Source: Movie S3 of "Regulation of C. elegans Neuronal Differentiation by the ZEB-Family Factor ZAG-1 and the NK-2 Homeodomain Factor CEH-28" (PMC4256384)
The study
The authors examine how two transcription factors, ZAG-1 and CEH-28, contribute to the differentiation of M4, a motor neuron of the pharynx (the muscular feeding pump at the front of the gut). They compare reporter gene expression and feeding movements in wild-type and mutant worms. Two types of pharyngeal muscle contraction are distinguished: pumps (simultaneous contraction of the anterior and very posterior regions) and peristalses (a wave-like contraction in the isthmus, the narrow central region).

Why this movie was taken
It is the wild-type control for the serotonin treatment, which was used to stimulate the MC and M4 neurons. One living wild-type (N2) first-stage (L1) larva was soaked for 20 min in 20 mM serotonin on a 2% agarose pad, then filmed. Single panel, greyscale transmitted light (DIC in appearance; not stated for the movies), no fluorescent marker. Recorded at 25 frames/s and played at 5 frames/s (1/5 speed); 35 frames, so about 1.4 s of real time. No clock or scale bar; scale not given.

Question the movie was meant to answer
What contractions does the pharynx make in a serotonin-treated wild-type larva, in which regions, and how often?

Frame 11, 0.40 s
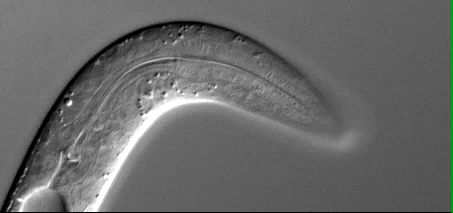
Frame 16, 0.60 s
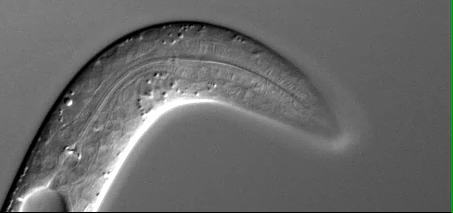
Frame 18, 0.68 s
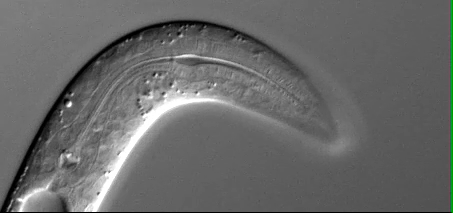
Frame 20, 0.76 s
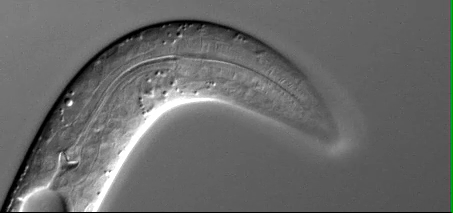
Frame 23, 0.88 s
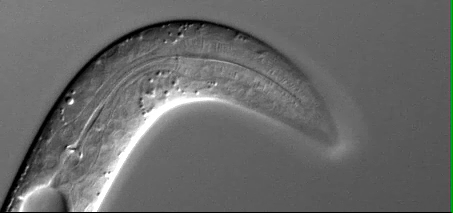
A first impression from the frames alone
The bulb-side isthmus opens late in every pump, but only once joins a travelling wave. Seen: a stretch of isthmus lumen beside the terminal bulb opens one frame after the corpus shuts in all three pumps, around bulb release. In pumps 1 and 3 it lasts about one frame with no resolved travel; in pump 2 it is continuous with the peristaltic opening. Established: a pump is described as involving corpus, anterior isthmus and terminal bulb, with the posterior isthmus opening only in peristalsis. Inference: it could be an abortive, M4-driven peristalsis on every pump, fluid displaced as the bulb recoils, or posterior isthmus muscle excited through coupling to the bulb. If abortive peristalses are real, scoring only full waves would underestimate M4 output and affect comparison with zag-1 or ceh-28 mutants.

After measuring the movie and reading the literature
Worm throat's rear end opens as pumps finish
In one serotonin-treated normal young worm, the rear end of the narrow part of the feeding tube, just ahead of the grinder, opened for about one video frame at the end of both pumps that had no swallowing wave, and an untreated worm showed this clearly after one of three such pumps; the cause is untested.

The feeding organ of C. elegans makes two described movements. In a pump, the front of the organ, the anterior isthmus and the terminal bulb contract together. In peristalsis, rarer and dependent on the M4 neuron, an opening travels through the posterior isthmus. The first reader saw the bulb-side isthmus open late in all three pumps, although the paper counts one peristalsis.

What decides the cause is missing: there is no M4 ablation, muscle calcium or fast filming, and the mutant movies do not settle it.

The opening itself is seen. On the straightened lumen, the stretch ahead of the grinder opens in 3 of 3 pumps (57-69 units, against at most 28.5 earlier in the pump). In 2 of 3 it is an isolated pocket lasting one frame, while the anterior isthmus is still closing. In pump 2 it is one end of the peristaltic slit. Pump 3's pocket matches peristalsis in contrast (119 against 99-103), while pump 1's is weaker (77). It lies in front of the grinder and is not moving cuticle.

It is less regular in untreated wild type. A clear pocket follows 1 of 3 usable pumps; two are marginal, and two more are masked by a lasting slit. The general claim is therefore 3 clear cases in 5 pumps without peristalsis, from two larvae.

The zag-1 mutants, reported never to peristalse, point both ways. Untreated, 0 of 6 pumps measured show a resolved pocket, but the corpus opening is barely visible there either. With serotonin, the same stretch changes after 7 of 7 pumps, after mid isthmus is quiet. Yet this is mainly a one-pixel shift of the lumen line, and its contrast falls where a pocket in the main movie raises it. It may be bowing, or an opening hidden by the DIC axis (inference).

So mechanical recoil, bulb-coupled muscle excitation and abortive peristalsis remain. I put the first two together at about 50% and an abortive wave at 35%. A fast bolus cannot be excluded at 40 ms per frame.

The source text and Table 2 do not report the event. The nearest paper opened, PMC6499512, says the posterior muscle stays relaxed during a pump and its calcium rises later, in peristalsis. What is left as new is the isolated end-of-pump pocket. The transport papers likeliest to show it could not be found or opened, so novelty is provisional.

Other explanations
1. Abortive or very short M4-driven peristalsis, about 35%. For: pump 3's pocket has peristalsis-like contrast; in pump 2 it merges with the full wave; the strong form is seen only in wild type; none resolved in 0 of 6 zag-1 pumps in S2. Against: no travel seen and mid isthmus closed in 2 of 2 isolated pockets; the 7 of 7 weak S4 changes, if they are openings, which is unproved.
2. A fluid bolus passing from the closing anterior isthmus to the bulb in under 40 ms, about 12%. For: the anterior isthmus is still closing in the same frames. Against: no bolus seen in mid isthmus; 25 frames/s cannot exclude it.
3. Grinder cuticle, drift or focus artefact, about 3% for the main movie. For the S4 signal alone, line displacement rather than opening is at least as likely as not.

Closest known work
Nearest opened: PMC6499512 (passages read; adults, DIC and GCaMP; figures and movies not viewed). Same: the region and the later timing; during a pump the posterior halves of pm5 'remain relaxed', and posterior calcium rises later, as a travelling wave in peristalsis. Left as new: a one-frame opening there at the end of pumps with no peristalsis, which the passages read do not describe.
PMC4256384: source paper, passages and Table 2 read.
PMC4267947 (abstract only, checks, not opened): terminal bulb driven through gap junctions, M4 to bulb synapse silent in wild type; relevant to coupling only.
Shimozono et al. 2004 (PMC1299054): isthmus calcium, could not be opened. From memory, Avery & Shtonda 2003 and Fang-Yen et al. 2009 filmed food transport; searches did not return them. These are the papers most likely to contain this, so novelty is not established.

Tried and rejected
Grinder cuticle edge-on: rejected. Serotonin-only effect: contradicted by one clear S1 event. 'After every pump' as a general claim: withdrawn, since S1 is clear in only 1 of 3 usable pumps. S4 as refutation of M4 origin: rejected, mostly line displacement with falling contrast. S2 as proof of absence: rejected, because its corpus opening is only about 12-18 units against 70-91 in the main movie, so a proportionate pocket would be near the 6-9 units of motion signal. S1 darkness index: only frame 50 stands out (134 against 96 and 98 either side); frame 11 is 45 (38 before, 25 after) and frame 22 is 74 (67, 49). Not run: kymographs of S5 and S6.

